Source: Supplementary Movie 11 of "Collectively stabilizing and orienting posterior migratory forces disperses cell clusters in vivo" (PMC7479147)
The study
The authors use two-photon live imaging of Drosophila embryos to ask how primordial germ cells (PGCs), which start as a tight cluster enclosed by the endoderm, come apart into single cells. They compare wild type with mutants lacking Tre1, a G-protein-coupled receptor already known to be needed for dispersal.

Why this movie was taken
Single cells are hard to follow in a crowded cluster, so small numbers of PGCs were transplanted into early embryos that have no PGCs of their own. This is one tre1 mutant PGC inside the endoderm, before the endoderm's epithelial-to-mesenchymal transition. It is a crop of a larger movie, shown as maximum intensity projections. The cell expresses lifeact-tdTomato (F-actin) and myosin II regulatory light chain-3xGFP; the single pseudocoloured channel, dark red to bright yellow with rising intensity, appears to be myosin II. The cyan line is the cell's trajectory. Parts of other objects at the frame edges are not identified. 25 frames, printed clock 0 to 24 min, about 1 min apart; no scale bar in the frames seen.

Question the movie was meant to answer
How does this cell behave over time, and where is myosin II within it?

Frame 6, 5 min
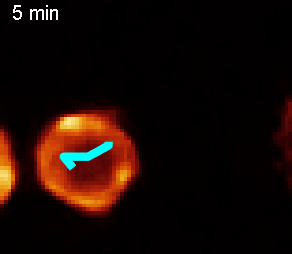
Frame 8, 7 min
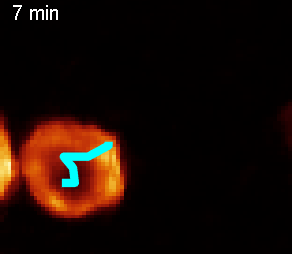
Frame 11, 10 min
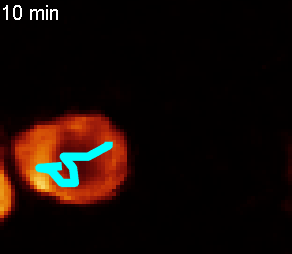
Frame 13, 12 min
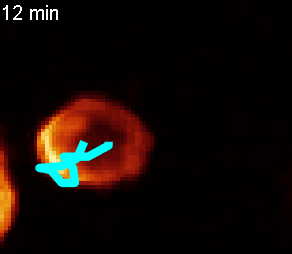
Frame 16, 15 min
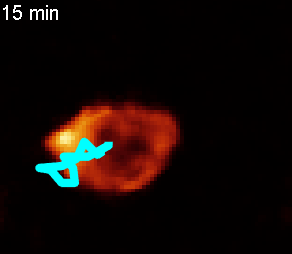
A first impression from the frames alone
The rear may travel around the cortex in one near-complete circuit instead of switching at random. Seen: the myosin II maximum steps in one rotational sense. It starts on one flank at 5 min, moves to the adjacent corner at 6, the side away from the neighbour at 7, and that side plus the next flank at 8. A small focus sits on the next flank at 9. The maximum is then on the neighbour-facing side at 10 to 12 and rolls back toward the first flank at 13 to 14. From 5 to 8 min the direction of travel turns in the same sense, and the track draws a small closed loop before the cell leaves it at 10 to 11 min. The notes treat these as separate dismantle-and-rebuild events. Inference: one slowly circulating contractile zone would explain the turns, the loop and the apparent reversal at 10 min without a new pole forming each time. Tre1 might then normally stop circulation rather than create polarity. Known from other work cited in the notes: germ cells outside the embryo can circulate cortical myosin with a period near 86 s. Sampled each minute, such a flow could appear as a slower rotation through aliasing, and even the sense of rotation could be false. Before 5 min and after 15 min the sense is mixed, and at 9 min the signal is scattered over several patches.

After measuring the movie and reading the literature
Germ cell's rear shifts mostly in one direction
In one mutant fly germ cell the brightest myosin patch moves around the cell edge mostly clockwise over ten minutes, but the two largest moves are near-half-turn jumps of unreadable direction, so the film cannot show that one patch really travelled.

The test that would settle this, fast imaging in depth, cannot be run on a film with one projected frame per minute. What follows is therefore a confirmed order and an undecided cause, in one cell of one embryo.

A germ cell lacking Tre1 still builds a myosin-rich rear and moves away from it, but the rear does not keep its place. Measured around the perimeter at 5 to 14 min, the brightest patch goes top, upper right, right, then left and upper left: a clockwise sum of 315 degrees in the crop and in the parent movie. Displacement lies opposite the myosin (mean cosine -0.52), so the small loop in the track is what a shifting rear would draw.

Whether one patch travelled is a different matter. Up to 9 min the maximum is mostly on the right; from 10 to 21 min it stays on the left in 12 of 12 frames. Between them the cell is nearly unpolarised, and the next frame shows a strong pole about 150 degrees away. That step, and the one from 4 to 5 min, could have gone either way round or neither; dropping them cuts the longest run from 630 to 330 degrees. Angles drawn at random from the two poles give a sum like the flagged one in 20 to 31% of trials. A wobbling rear that dissolves and re-forms opposite is enough.

Some results go against that reading. The run extends from 1 to 14 min, and at that length is rare under the two-pole model (p 0.004 to 0.03). A second mutant cell also runs clockwise; corrected over the four cells not used to form the idea, its p is 0.006, but all four combined give 0.064. Three of five mutant cells show no run. A shuffle test that seemed to count against drift proved too weak to do so on synthetic drift. None of five wild-type cells shows a reliable run, but their rears barely move, so this says nothing about Tre1 and sense.

A hidden 86-second flow is unlikely: the expected step near 109 degrees fits no window.

The paper reports frequent reorientation and shows this cell in Fig. 4c, but plots only the cosine of the angle, which hides sense. The same group later found circular myosin flow in 41% of extracted germ cells and proposed that guidance cues harness it. Only a slow in-embryo drift would be new. Signed angles from all 20 published mutant cells would be the cheapest next test.

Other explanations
1. A contractile zone drifting slowly clockwise for part of the time (about 27%). For: sign randomisation in the flagged cell gives p 0.004-0.10, 7 of 9 settings at 0.018 or less. In one of four other tre1 cells p is 0.006-0.12, 8 of 9 settings under 0.05, and its bright arc is seen bottom, left, top, right. Corrected over those four cells, not used to form the idea, its minimum p is 0.006; combined over the four, p 0.064. At 6->7 and 7->8 profiles match best after -30 and -15 deg shifts (r 0.64, 0.77). Against: 3 of 5 tre1 cells show no run; both runs shrink when ambiguous steps are reversed (second cell 840 to 270 deg); no fixed rate fits the whole movie (R 0.55). Dipole direction is weaker: sign p 0.04 and 0.07 in the two cells. The order-shuffle test is non-significant in the flagged cell (0.22-0.66) and mixed in the second (0.011-0.16), but a synthetic drift shows it is weak: power 0.35 at -36 deg/min with 20 deg jitter against 0.98 for the sign test. It therefore does not exclude drift.
2. A fast circular flow of 86 s aliased to a slow one (under 5%). Known in extracted cells, but it should step about 109 deg per frame; fits at +/-109 are poor in every window (R 0.07-0.25), and the rear stands still for 12 min.
3. Projection, overlay and window choice as the whole cause (about 5%). The cyan track hides part of the left cortex from about 11 min; neighbour contact at 7-8 min was cut. The order survives all settings, but turning out of plane cannot be excluded.
4. Bodily rotation of the cell: not testable without a surface landmark.

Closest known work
Nearest: PMC9473612 (opened; same group). Extracted stage 5 Drosophila germ cells show periodic circular actin and myosin flow, period 86 +/- 21.7 s, in 41% (78/188), and stochastic myosin accumulations in 29%; it proposes that embryonic guidance cues harness and direct these flows. Differs: outside the embryo, stationary, no tre1 cell with circulating myosin in the passages read. Left as new, if real: a slow (minutes) one-sense drift of the rear in tre1 cells inside the embryo.
PMC7479147 (source, opened): same cell, frequent rear reorientation; no sense or run analysis found.
PMC5010735 (opened): zebrafish mesendoderm cells alternate runs and tumbles, like the favoured reading; differs in organism and protrusions.
PMC4753493 (not opened, search abstract): modelled actomyosin layers give travelling waves and vortices.

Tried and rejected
- First comparison dropped tre1 cells of Movie 9 by a name-filter mistake; redone in a check.
- Neighbour merged into mask at 7-8 min; cut in a check. A check masks are nicked by the cyan line at 12 and 14 min; Movie 9, with an inpainted track, gave the same angles.
- A general one-sense bias in tre1 cells: not supported; in the other four, same-sense consecutive large steps are 23 of 51 (peak) and 19 of 39 (dipole).
- Wild-type contrast as evidence about Tre1: no run in 5 cells (lowest sign p 0.40 over 9 settings), though one (W4) reached 510-525 deg at two settings, and rears that hardly move cannot reveal sense.
- A sixth wild-type cell was left out for failed segmentation.
- Order-shuffle test as evidence against drift: withdrawn, too little power.
- Aliased 86 s flow: poor fit.

